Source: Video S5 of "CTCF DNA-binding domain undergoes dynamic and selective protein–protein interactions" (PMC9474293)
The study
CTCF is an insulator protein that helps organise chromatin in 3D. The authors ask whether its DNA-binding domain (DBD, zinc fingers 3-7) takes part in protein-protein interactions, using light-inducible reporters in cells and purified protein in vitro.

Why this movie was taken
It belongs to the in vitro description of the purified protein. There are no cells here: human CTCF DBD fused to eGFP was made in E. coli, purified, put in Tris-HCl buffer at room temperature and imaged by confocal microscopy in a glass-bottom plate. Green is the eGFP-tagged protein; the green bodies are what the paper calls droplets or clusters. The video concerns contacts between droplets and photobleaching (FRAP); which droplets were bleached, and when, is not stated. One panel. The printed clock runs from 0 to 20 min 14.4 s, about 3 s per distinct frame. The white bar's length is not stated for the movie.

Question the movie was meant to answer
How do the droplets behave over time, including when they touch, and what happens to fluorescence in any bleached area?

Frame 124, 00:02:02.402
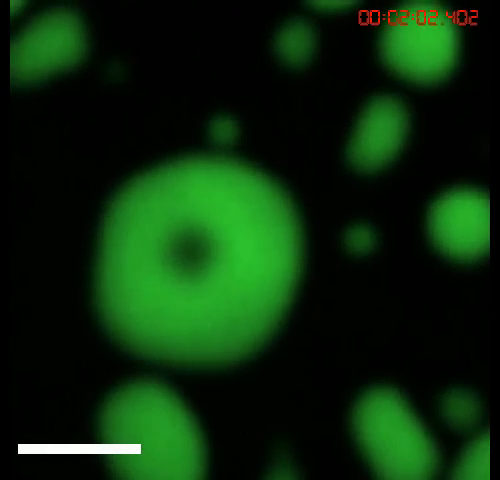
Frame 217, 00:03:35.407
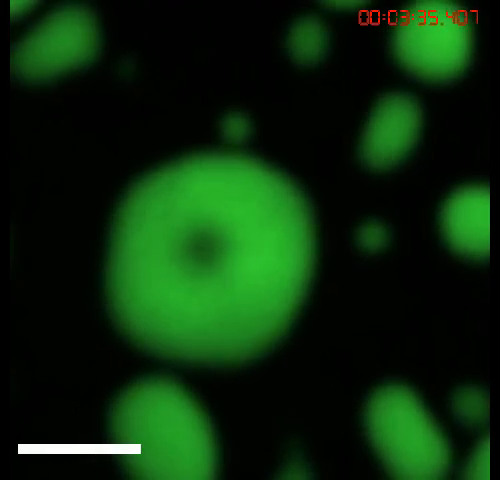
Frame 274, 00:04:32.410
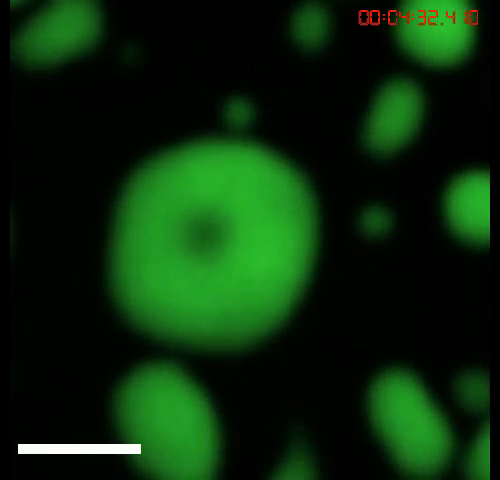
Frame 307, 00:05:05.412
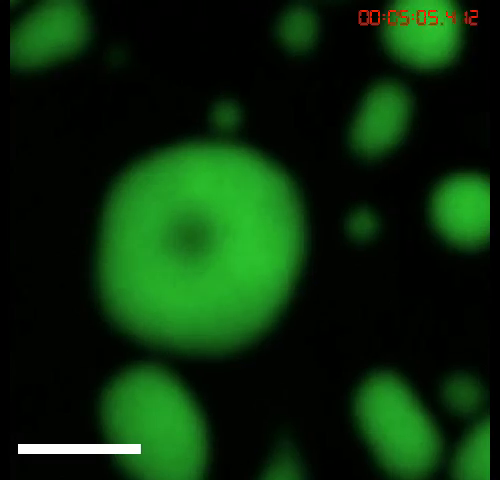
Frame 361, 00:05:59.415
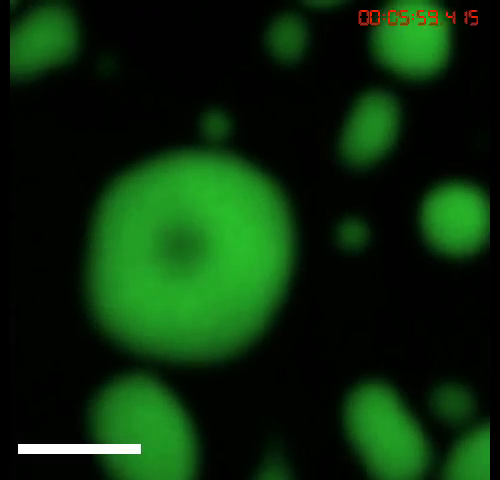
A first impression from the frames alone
The whole recovery follows one hyperbolic diffusion law, with no immobile fraction needed. Seen and measured in the notes: recovery is about 25% at 2.0 min, 37% at 3.6, 43% at 4.5, 48% at 6.0, just over half at 7.1, nearly 60% at 8.4, two thirds at 11.5, just over 70% at 14.1, 75% at 17.1 and nearly 80% at the end. Established: the centre of a Gaussian spot spreading in two dimensions recovers as t/(t+tau). A single tau of about 6 min gives 25, 37, 43, 50, 54, 58, 66, 70, 74 and 77% at these times. Inference: the long tail that the notes left open between slow diffusion and a long-lived bound fraction is what free diffusion alone predicts. DBD contacts would then be slow but almost all exchanging. Fitting an exponential would wrongly give a plateau and an immobile fraction.

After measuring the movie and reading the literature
Bleached hole fades in place, barely widening
In the one droplet filmed, the brightness at the centre of a bleached spot returns along the curve free diffusion would give, but the dark spot fades almost in place instead of spreading, so simple free diffusion alone does not explain how it refills.

First, what is missing. This is one bleached spot in one droplet. There is no second spot size and no fixed eGFP control, and the test of whether the lost darkness reappears across the droplet failed, because the reference droplets drifted by as much as the effect sought. So the cause of what follows is untested.

The question is what carries fresh protein into a bleached spot inside a droplet of the CTCF DNA-binding domain. The first reader saw brightness at the centre follow t/(t+tau) and concluded that free diffusion alone explains it.

The observation is correct. The centre recovers 25% by 2 min, 47% by 6 min and 77% by the end, and one hyperbola with tau of 368 s fits well. The warning about exponentials is fair too: one would report a plateau of 0.79 that the movie does not show.

The explanation fails when the whole spot is examined. Molecules diffusing freely in the plane fill a hole by spreading it. Here the hole lost over three quarters of its depth while its half-width went only from 24 to 30 pixels. It was narrower than single diffusion predicts in 34 of 34 time blocks after 100 s, under each of three display gammas. Numerically spreading the real hole gave 42 pixels, so the measurement can detect widening. Letting the bleach extend through the droplet as a cone does not help. A flat, pancake-shaped bleach would fit; I discount it on optical grounds only.

Models with an added in-place process fit about two to three times better. The biologically attractive one holds DBD molecules on neighbours for minutes, then lets them move freely, as seen by single-molecule tracking in other condensates. Fitted explicitly it reproduces the width, with release in about 9 min. But it recovers too far at the end, forecasts late frames only modestly better than single diffusion, and its mobile fraction depends on the assumed gamma. A dark state of eGFP that recovers by itself, or several diffusing populations, remain possible.

The paper shows stills of another droplet and calls recovery rapid; Figures 1 and S1 contain no in vitro curve or profile. The two other movies opened cannot test it.

What stands is a caution: a good hyperbolic fit at one point does not establish diffusion, and neither full mobility nor an immobile fraction can be read from it. Several spot sizes and a fixed eGFP control would decide.

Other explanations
1) Free 2D diffusion with one D (the reader's): fits the centre curve alone, fails the profile in 34 of 34 blocks. About 4%. 2) One D in 3D with a conical bleach: nine versions simulated, all rms 0.020-0.023 and 40-42 px at the end. Against my rejection: an unconstrained Gaussian with axial width half its lateral width fits well (rms 0.0092); I discount it because one-photon beams are not expected to bleach a pancake, which is an optical argument and was not measured. About 15%. 3) Reversible dark state of eGFP: would fade in place. Published GFP photoswitching is on a scale of seconds (PMC4169462) and this component takes minutes, but without a fixed control it stays open. About 20%. 4) Two diffusing populations (rms 0.018) or diffusion plus 17% immobile (0.020): better than single D, and the immobile version comes near the final width (28.1 against 30.3 px), but both are too wide at 213 s (28.2-28.9 against 24.9 px). Mixtures with more rates were not tested. About 20%. 5) Focus, drift or display artefact: the rim ratio, three gammas, and four sectors agreeing to 695 s argue against it. About 6%.

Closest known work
Nearest opened: PMC10264073 (passages): single molecules in condensates switch between a confined network state and a mobile state, and slow FRAP can mean waiting on the network. Same mechanism as my candidate, shown there by tracking; only inferred here. PMC8580480 (opened, passages): fits whole radial profiles of bleached condensates; PGL-3 and coacervates follow simple diffusion, apart from a small fast uniform recovery "with unknown cause". Same method idea, opposite outcome. PMC12141447 (opened, passages): postsynaptic condensates with 80% mobile, 20% immobile protein from 2D-diffusion fits to mean intensity. PMC4169462 (opened, passages): GFP photoswitching creates false FRAP conclusions. Abstracts only: PMC9758202, PMC6451077, PMC9043196 (PPAR-gamma droplets driven by a zinc-finger DNA-binding domain). What is left as new: the profile measurement in one droplet of a zinc-finger domain; no paper found on in-place fading in CTCF droplets.

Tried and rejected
Flat-fielding by a plane fitted to each frame made the hole seem to narrow; set aside because it ignores the droplet's own domed brightness. Mass balance against neighbours: whole-droplet trends of +3.5% and +0.1% per 1000 s against two reference droplets, while those two drifted 3.4% against each other; inconclusive. Its first version (combined references) is superseded. Scaling with spot area: cannot be done, one spot, and the movie's bar length is unstated. Figure 1H could only be judged by eye.

